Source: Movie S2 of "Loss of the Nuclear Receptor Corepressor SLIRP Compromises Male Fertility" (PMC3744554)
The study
SLIRP is an RNA-binding protein, known from earlier work to repress nuclear receptor activity and to be present in mitochondria and in human testis. The authors made a mouse lacking SLIRP and examined its males' breeding, sperm production, sperm movement (by computer assisted sperm analysis) and sperm structure.

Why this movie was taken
It shows live sperm from the epididymis of SLIRP knockout mice, recorded after 30 min of capacitation at 37°C in human tubal fluid. A companion movie shows wild type sperm under the same conditions. Single panel, greyscale, with bright objects on a dark field; 337 frames, 640 by 480 pixels. No fluorescent marker or stain is mentioned for this recording, and the optical mode is not stated. No clock or scale bar is visible in the supplied frames, and the frame interval is not given.

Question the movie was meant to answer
How do sperm from mice without SLIRP move, in terms of any movement at all and of forward travel across the field?

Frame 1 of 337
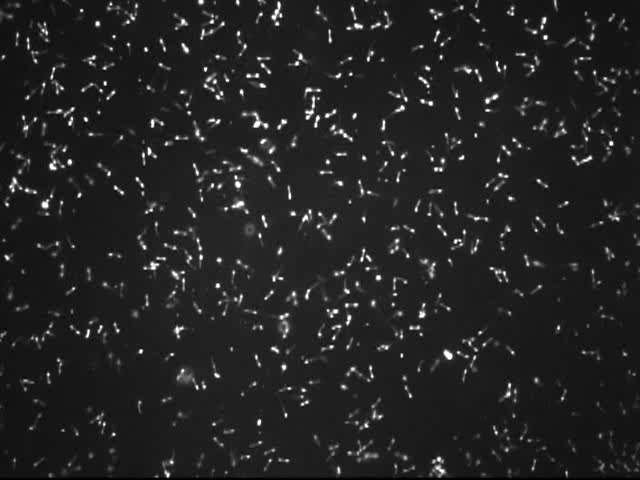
These are mature sperm from the epididymis of mice lacking SLIRP, dispersed in capacitating medium so that their swimming can be judged. Each sperm is a motor behind a compact nucleus: the midpiece wraps the start of the flagellum in mitochondria, and the long principal piece carries the axoneme onward, where dynein, fuelled by ATP from glycolysis and mitochondria, slides microtubules to bend the tail. In normal sperm, bicarbonate and calcium raise cAMP and PKA activity during capacitation, supporting vigorous beating and, in some cells, hyperactivation. Because SLIRP is known to bind RNA and reside in mitochondria, its loss could plausibly weaken energy supply or tail construction. The movie separates two outcomes: whether a sperm moves at all, and whether its beat carries it forward.

At this moment the sperm are numerous and mostly separate, with a few small groups, and they point in all directions without shared alignment. Many appear as short rods with bright ends, probably the head and midpiece, while the thin principal piece likely scatters too little light to show. Fainter, blurred sperm lie at other depths. Hundreds of sperm therefore reached the epididymis, but a single frame cannot tell live from immotile cells, or beating in place from progress.

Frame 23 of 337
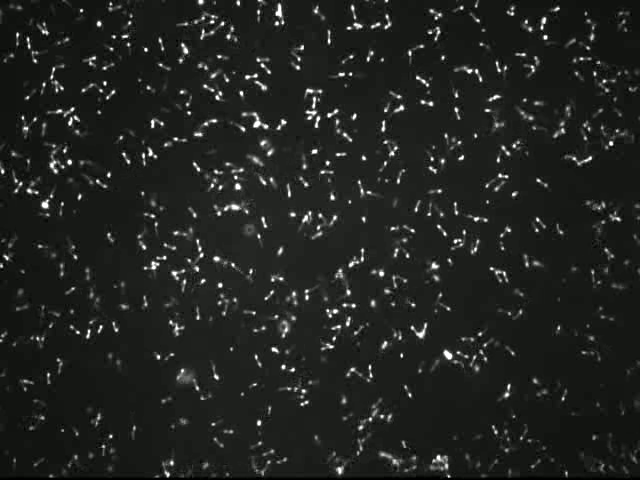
The knockout sperm divide into at least two behaviours: many cells stay put, while others swim forward slowly. Numerous sperm, including the angular group above centre and isolated rods near the middle, keep the same position and orientation, so bulk fluid flow is not carrying the population. Among them, one bright sperm sets out beside the faint ring-like body above the middle and covers about three head-and-midpiece lengths in small, even steps. Another travels two to three lengths away from the angular group. Below the central group a bright sperm advances about two lengths onto a stationary cell, so that the two now make a V.

These independent paths, in different directions past still neighbours, point to flagellar thrust from dynein-driven bending, so loss of SLIRP abolishes neither beating nor forward movement in these cells.

The still cells may be dead, energy-starved, structurally defective or stuck to the glass. Whether the swimmers are slower or fewer than normal, and whether that comes from losing SLIRP, this population alone cannot say.

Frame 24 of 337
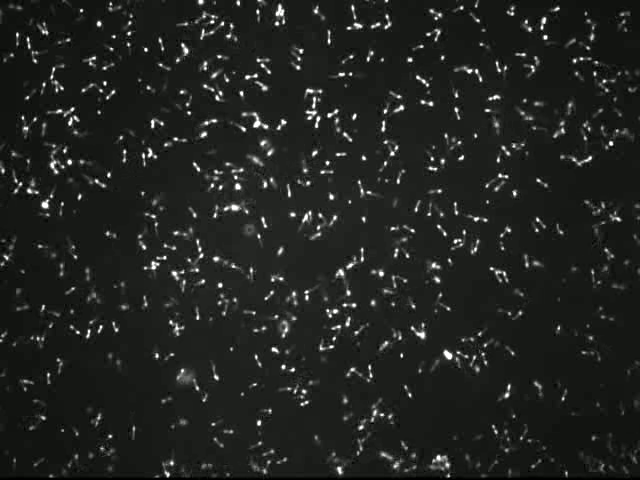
The motile knockout sperm show mostly turning at this time scale: over a single frame step, scattered cells change angle or apparent length while most neighbours hold exactly still. In the V below centre, the limb belonging to the moving cell shortens while the stationary cell keeps its place, which fits one sperm rolling or tilting as it pushes against another. Above centre, one oblique rod becomes two bright spots, and a nearby one shortens. Both probably reflect bending or rolling out of the focal plane as dynein activity switches between sides of the axoneme.

The sperm that have been advancing move only about a tenth to a fifth of a head-and-midpiece length in this step, so progress cannot be seen in one frame and the beat's side-to-side swing dominates. The turning here therefore does not mean that the cells beat in place. The unknown frame interval rules out a beat frequency.

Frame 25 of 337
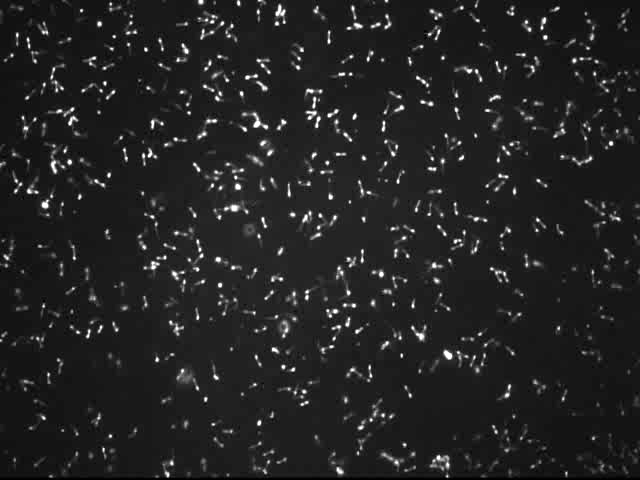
The motile knockout sperm are still bending, and the step is again too short for clear travel. The V below centre keeps its shape: its stationary limb stays where it was while the bright cell touching it changes only slightly, so this is one sperm pressing past another and not a single flagellum swinging open and shut.

Left of centre, a nearly upright rod swings to an oblique angle around almost the same position. In sperm that are advancing, the head and midpiece also swing from side to side, as expected when the flagellar beat yaws the head; a pivot over one frame can therefore belong to a swimming cell as well as to one stuck by its head. Most neighbours stay still, including much of the central group, so these cells are not being moved by a shared current. The picture as a whole sharpens at this frame because the file refreshes its detail, so newly visible spots are not evidence of movement.

These sperm have enough ATP and a working enough axoneme to bend.

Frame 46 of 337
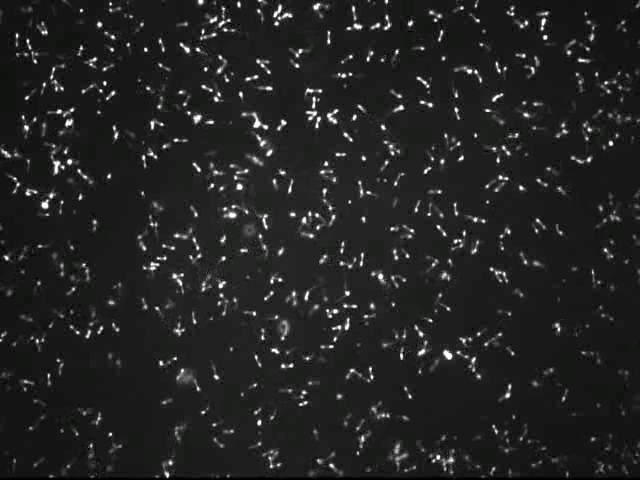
The knockout sperm continue to split into still and active cells, and over this longer interval the active ones are clearly making headway. The angular group above centre holds its layout, so flow cannot explain the changes. The sperm that left the angular group covers about three more head-and-midpiece lengths, its head rocking as it goes, and comes up beside two upright stationary rods. The one that started by the ring-like body advances two to three lengths, until it meets a stationary rod beside a second faint round body.

In the V below centre, the bright cell slides on by a little over one length and now lies on the far side of the stationary cell, which has turned but kept its place. The V was therefore two sperm meeting, and the mover was not tethered.

Just above the central group, two cells that had come together separate again: one stays and pivots, while the other draws away toward the group with a faint shaft trailing behind its bright end. Beating flagella thus produce net thrust in several cells, though the paths are slow and curved.

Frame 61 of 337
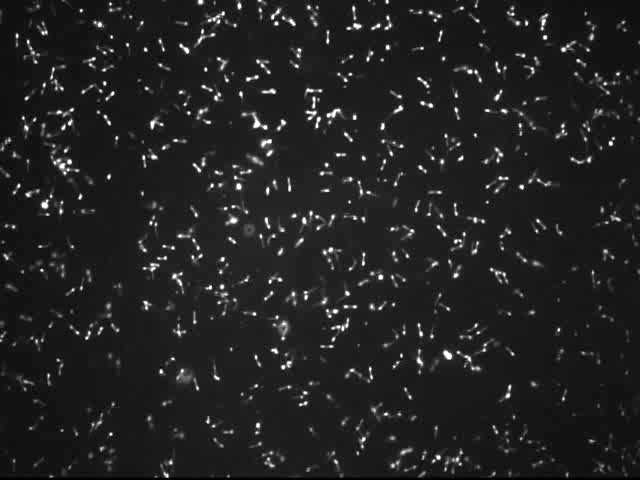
Several knockout sperm are now making steady forward progress past still neighbours. The string above the central group resolves into two cells: the upper one stays and turns, while the lower one swims about two head-and-midpiece lengths past the outer edge of the group, its bright end leading and a fainter shaft trailing. That is the advance the string had suggested.

Just above and left of the group, the sperm that came down from the angular group passes two upright rods, covering about two lengths; the rods barely move. Within the group, the curved cluster opens into a looser row, and the rod at its lower edge tilts from nearly level to oblique and slides about one length outward. That slower shift fits weak or lopsided thrust, though pushing by neighbouring cells could contribute.

The upper bar of the angular group also remains fixed, so these are flagellar movements, not flow. Progress without SLIRP is thus real but slow, and many cells still do not move at all. Whether adhesion, energy or tail structure keeps them still remains open.

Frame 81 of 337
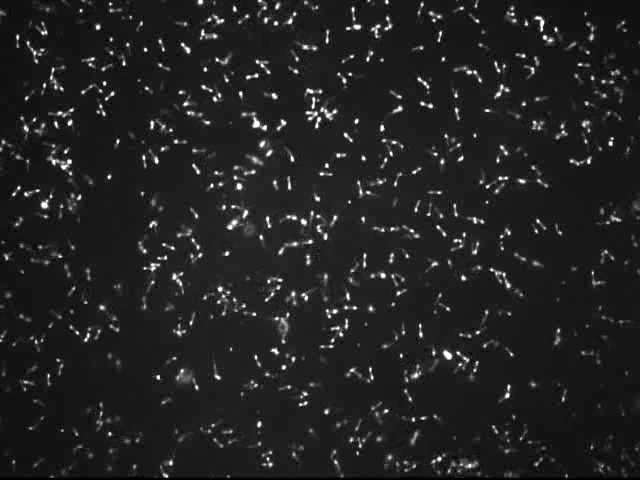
Knockout sperm keep converting their beat into progress. The leftmost of three upright cells above the central group, the swimmer that had come from the angular group, leaves its two still companions and moves in small, fairly even steps about three head-and-midpiece lengths toward a neighbouring clump. The sperm that passed the edge of the central group swims a further two to three lengths into open space among stationary rods. Both go in different directions, and the neighbours stay fixed, so flow did not carry them; flagella producing net thrust fit best.

Other active cells turn or regroup. Within the central group, a steep rod swings almost level and meets a stationary cell end to end. The small cluster just below that group loosens, and one or two of its members shift toward the group. The angular group above centre keeps its upper part, but cells gather at its lower side into a compact rosette.

Tail beating, collisions and perhaps sticking heads could together produce this regrouping. Some dynein-driven propulsion clearly survives without SLIRP, while many cells still stay put.

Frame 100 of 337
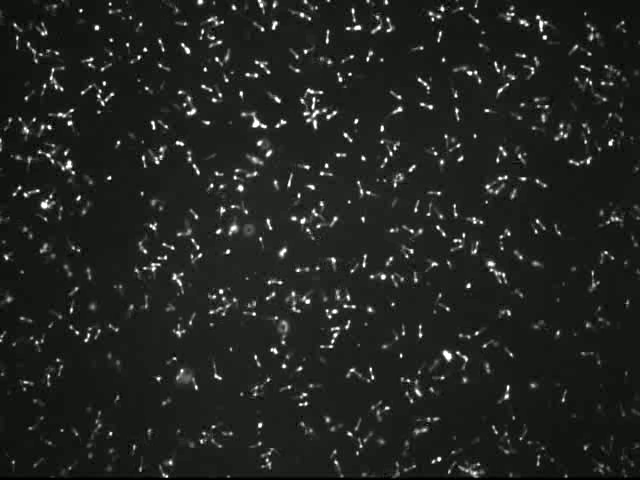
The knockout sperm keep trading partners, and one goes on swimming without pause. The sperm that left the central group travels about three more head-and-midpiece lengths through a field of still rods, bright end forward. Its path bends slightly but never doubles back, which makes it a sustained run, not a brief push.

Below the group, the rod that had met a stationary cell end to end now slides over it until the two overlap, so the contact has become closer and the mover, not the anchored cell, supplied the motion. The arc of cells at the left of the central group dissolves. Just below, faint smeared shapes give way to a loose row of sharp rods; at least one member swims in over one to two lengths, though others may simply have entered focus.

The very bright body and many isolated rods stay put, again arguing against flow. Dynein-driven propulsion thus persists without SLIRP in some sperm, slowed or halted in others by collisions, while a large still fraction remains unexplained.

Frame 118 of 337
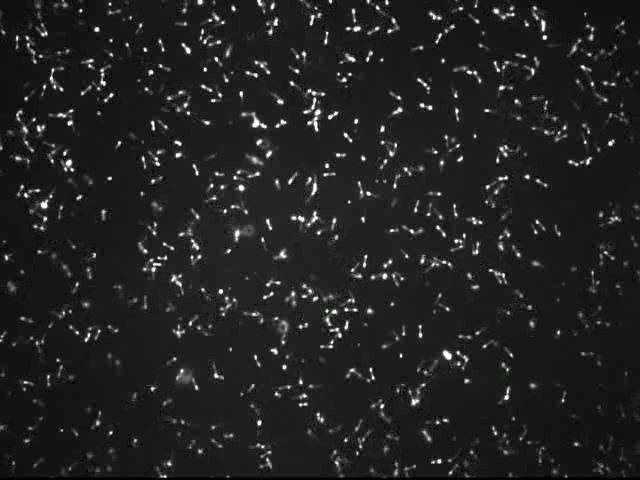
The loose row of knockout sperm below the central group breaks up because its members swim off. One heads outward for about two head-and-midpiece lengths and comes to rest against a stationary oblique pair; another turns back toward the group over a similar distance, a thin shaft trailing behind it. The row was therefore made of motile cells crossing paths, held together only for a moment.

Farther out, the sperm that left the central group continues for about three more lengths, briefly crowded by two other cells as it passes them.

The compact clump just below the central group splays into three prongs. It holds a moving sperm lying across a stationary one, and the new prongs are probably the mover's ends emerging as it turns, not cells levered apart from a common base. In the angular group, the upper bar holds while the lower rosette narrows.

Flagellar thrust without SLIRP thus moves cells over several lengths and carries them past one another, while still neighbours show that no current is doing it.

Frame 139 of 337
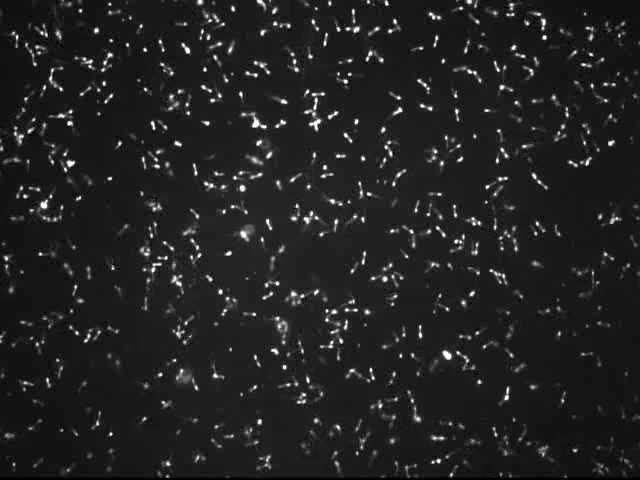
The knockout sperm turn their beat into slow but continued travel. The curved upright cell above the central group proves to be crowded cells that separate; one swings to oblique and slides, in small even steps, about two head-and-midpiece lengths outward. The sperm that had stopped against the oblique pair leaves it and swims three to four lengths on, while the long-running swimmer farther out adds about three. All three pass rods that hold their places, so flagellar thrust is more likely than flow.

The three-pronged clump below the central group comes apart: the stationary cell stays at its old spot, and the sperm that had been lying across it emerges on the far side as a separate, fainter rod. Contact had not trapped it.

Bending machinery thus keeps working without SLIRP and yields net forward movement in several cells at once. Meeting another sperm slows or turns some of them, so weak thrust cannot be blamed alone for short paths, and many neighbours remain motionless.

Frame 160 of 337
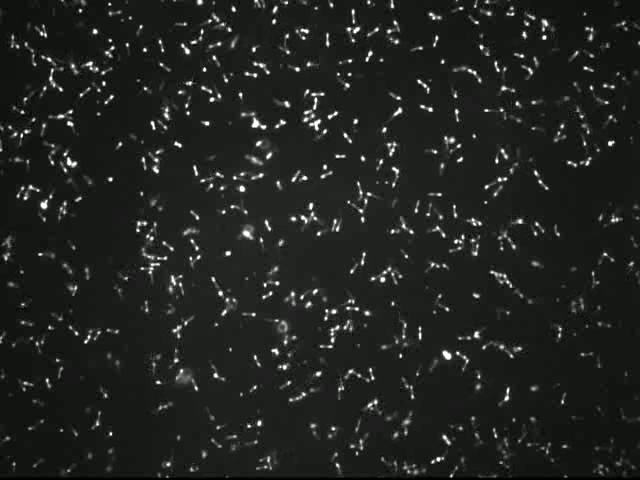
Knockout sperm are meeting stationary cells and lining up with them, while others keep swimming. Right of the central group, the cell that had been sliding outward curves down over about two to three head-and-midpiece lengths and comes to lie beside an upright, motionless rod, so that two upright rods now stand together. Above the central group, a bright sperm moves about one length to settle alongside a stationary oblique rod, which makes a parallel pair. The standing cell barely moves in either meeting, which favours flagellar thrust of the newcomer over flow. Head contact or steric guidance along a neighbour could cause the alignment; I cannot tell which.

Elsewhere the long-running swimmer adds about three lengths, and the sperm that left the oblique pair turns downward over two to three.

The arch below the central group and the very bright body hold still. Active axonemes therefore persist without SLIRP, and several drive sustained, curving runs, although many sperm remain fixed.

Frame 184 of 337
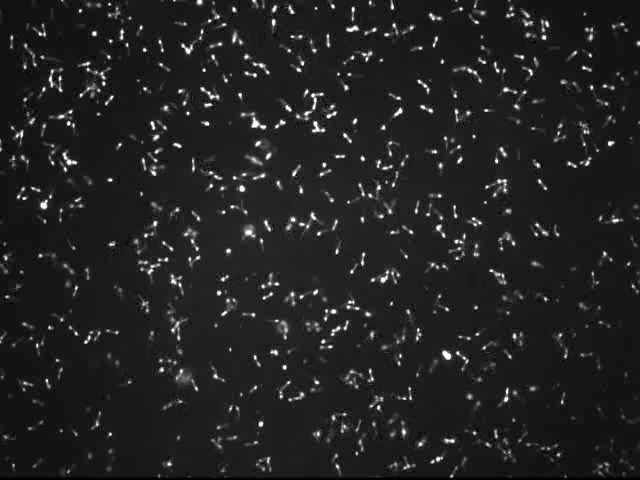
The knockout sperm work loose from the neighbours they had joined. Of two parallel rods above the central group, one swings until the pair forms a V and then creeps away over several small steps to lie about one head-and-midpiece length off; its partner stays where it was. Right of the group, the sperm that had drawn up beside an upright rod leaves it and moves about two lengths on. In both cases the standing cell is left behind, so flow is unlikely and a beating flagellum freeing itself fits better.

At the arch below the central group, two swimming cells come up to the left limb and crowd it into a compact cluster. The limbs of the arch themselves keep their positions, so this is arrival of motile sperm at a fixed group, not folding of the group.

Two other sperm each swim about three lengths along curving paths. Near the bottom, many faint cells gather or enter focus.

Dynein-driven propulsion thus persists without SLIRP, while many neighbours, including the very bright body, remain still.

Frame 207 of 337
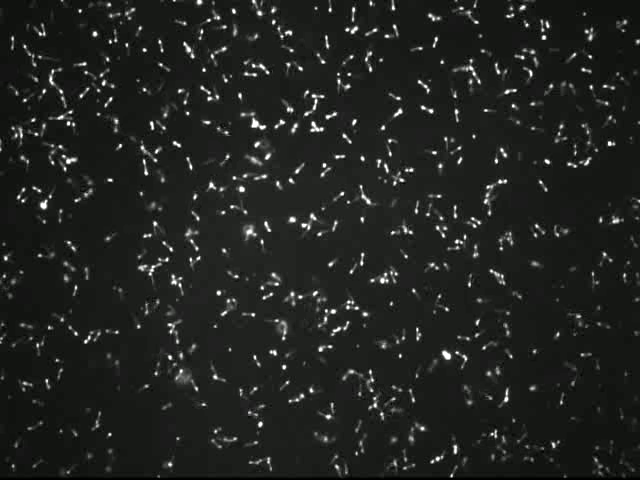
Swimming knockout sperm pass through the stationary groups and remake contacts as they go. Below the central group, an upright sperm first shows a faint curved shaft, probably its flagellum in mid-bend, then tilts as its bright end creeps, in small steps, about one head-and-midpiece length away. The oblique pair beside it holds its place, so flagellar thrust fits better than flow.

At the arch farther down, the motile cells that had crowded its left limb disperse, and its fixed limbs are plain again. Another sperm comes down past the open end of the arch over three to four lengths, and with others it briefly forms a chain between the arch and a branching cluster below. The chain is thus a queue of moving cells, not a stretched group.

The long-running swimmer farther out adds about three lengths in a nearly straight line. The faint gathering near the bottom thins, through dispersal or focus loss.

Axonemes therefore keep propelling some cells without SLIRP. Many neighbours and the very bright body stay still, and adhesion remains one possible reason.

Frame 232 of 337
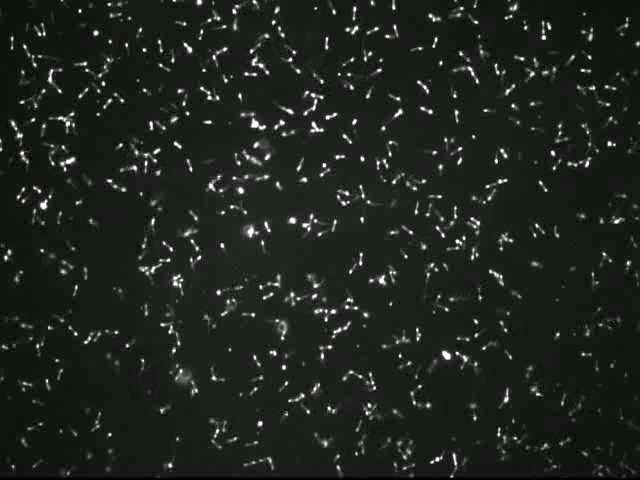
The knockout sperm now gather in places as swimmers reach still cells. In the upper left, several sperm approach a small upright group in small steps and form a crowded clump with it. Isolated rods beside it hold still, so active tails fit better than flow; some cells may simply have entered focus.

To the right of this clump, two small rods advance toward the faint ring-like body, one by about two head-and-midpiece lengths and the other by one to two, and end close together at its edge. Below the central group, the upright sperm that had been creeping away picks up about two lengths more. Far from these groups, an isolated bright sperm swims three to four lengths in open space, passing close beside a stationary round cell without stopping.

The arch below the central group keeps its limbs, while the branching cluster beneath it loses most of its members as they move off or lose focus. Net thrust thus survives without SLIRP in cells that meet no obstacle as well as in crowded ones, and many cells, including the very bright body, remain still.

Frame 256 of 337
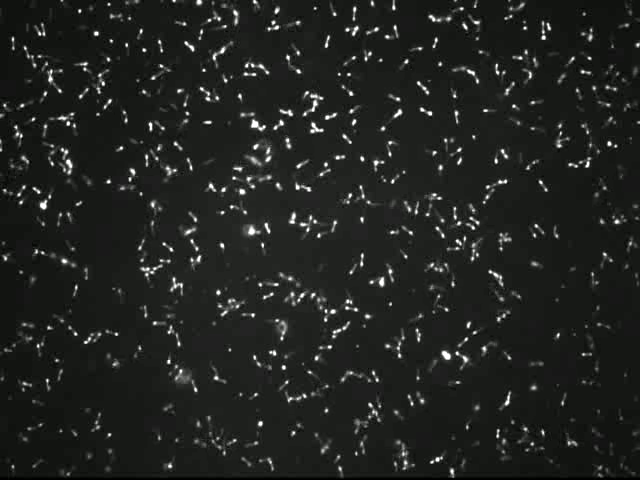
The knockout sperm break up contacts they had only just made, because at least some of them are still swimming. The crowded clump in the upper left thins as one bright sperm crosses it and leaves, about three head-and-midpiece lengths from where it started, while the upright rods of the group stay. Contact there slowed the cell at most briefly, though focus loss may account for other missing members. The curved cluster near the middle likewise separates: one sperm swims off for about three lengths with its midpiece rocking from side to side, and another leaves the opposite way.

Individual cells still pivot. Right of the bright clump above centre, a level rod turns upright around nearly the same spot. Beside the branched central group, a round bright spot becomes a short upright rod, probably a sperm seen end-on that tipped into the focal plane.

Two sperm in the lower part of the field each cover about three lengths. Active axonemes drive all of this; the very bright body and many rods hold still, arguing against flow.

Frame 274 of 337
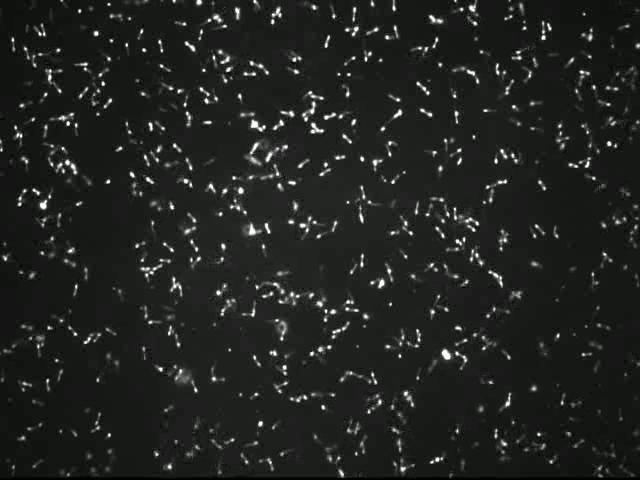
The knockout sperm are now collecting around the faint ring-like body above the central group. Smeared cells on its near side gradually sharpen into rods bordering the body, while a rod to its right tilts and shifts toward it by about one head-and-midpiece length. Active tails probably press some cells against the body, where heads may stick, though cells settling into focus could produce much of the sharpening. The body could be a shed round cell or debris. Just below it, a short level row lengthens into a string by addition or turning of cells.

Travel continues elsewhere. The sperm that had left the upper-left clump advances one to two lengths toward the string. Low in the field, one isolated sperm swims almost level for about three lengths and another for about two, both past motionless cells. The arch's limbs, the bright clump and many isolated rods hold still, so flow cannot explain this.

Force generation and forward swimming thus persist without SLIRP in a minority of cells; adhesion, low energy and tail defects remain possible for the still ones.

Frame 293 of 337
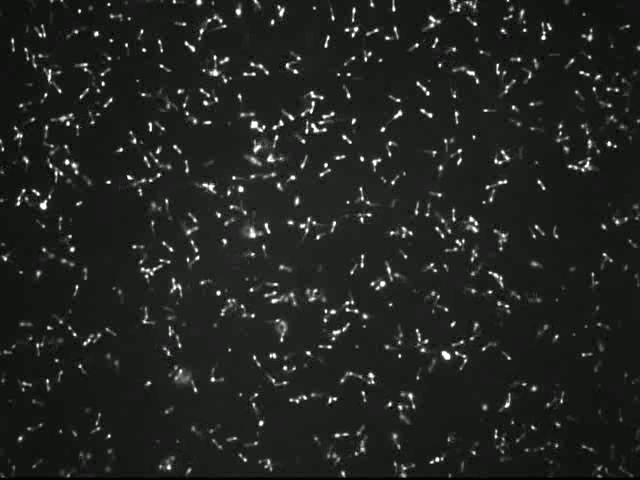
The knockout sperm around the ring-like body now work loose from it, so the head sticking I suggested there was at best brief. The sharp rods bordering it lose their parallel arrangement, and one cell emerges at its far side. To the right of the body, an oblique cell swings upright, holds that pose for several frames with its shaft in line, then turns and moves off; it ends about one to two head-and-midpiece lengths away and is still in view.

Contacts also form. Left of the string below the body, the sperm that has been crossing from the upper left swims in over one to two lengths and runs against a nearly stationary neighbour, which makes one compact clump. The mover supplies the approach.

Low in the field, two isolated sperm each add two to three lengths, their paths nearly straight. The string, the branched central group and the very bright body hold still, so flow is unlikely. Flagellar force without SLIRP thus still gives sustained swimming in some cells, interrupted where they meet others.

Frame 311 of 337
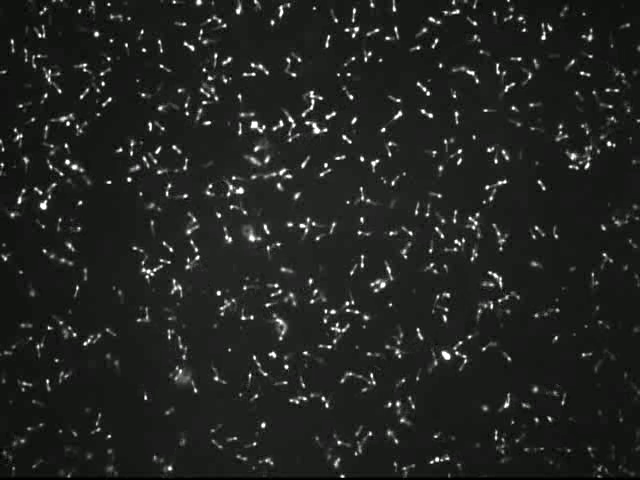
The knockout sperm again undo contacts they had recently made. The compact clump left of the string tightens and then opens over several small steps into a loose loop reaching the stationary round bright cell. Flagella bending in different directions, and cells swimming on past one another, could pry it apart this way, so the gathering gave no lasting attachment.

At the ring-like body, one sperm swings away from its edge and moves off by about two head-and-midpiece lengths, rotating from upright to level and back as it goes. Another appears to slip down about one length and join the near end of the string, though it is too blurred to match securely. In the angular group, the upper hook holds while cells at its lower side bunch together.

The isolated swimmer low in the field covers two to three more lengths, passing very close to a stationary round cell without stopping. The branched central group, the arch and the very bright body stay put, arguing against flow. Flagellar force therefore persists without SLIRP and carries some cells steadily forward.

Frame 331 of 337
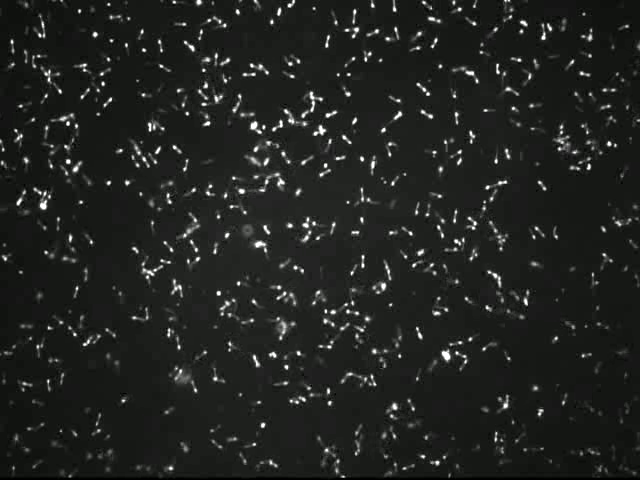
Paired knockout sperm come apart as one member swims off. Beside the second faint round body, what looked like one upright cell is a tight pair: the two turn about each other, lie side by side, then separate. One stays near its original spot, and the other moves away by one to two head-and-midpiece lengths. The apparent rotation is thus two cells unlinking, with the mover pulling the pair round, and needs no lopsided beat.

The bright clump touching that round body creeps away in small steps by about one length and ends separate from it. The round body holds still, so flow is unlikely.

Left of the string, the loose loop folds back around the stationary round cell, and then cells slide out beyond it, one by about one to two lengths, to form a row beneath the string. They pass the still cell and leave it behind.

The isolated swimmer low in the field adds about three lengths. The arch and the very bright body do not move. Propulsion persists without SLIRP in a subset of sperm, slow and often turned by encounters.

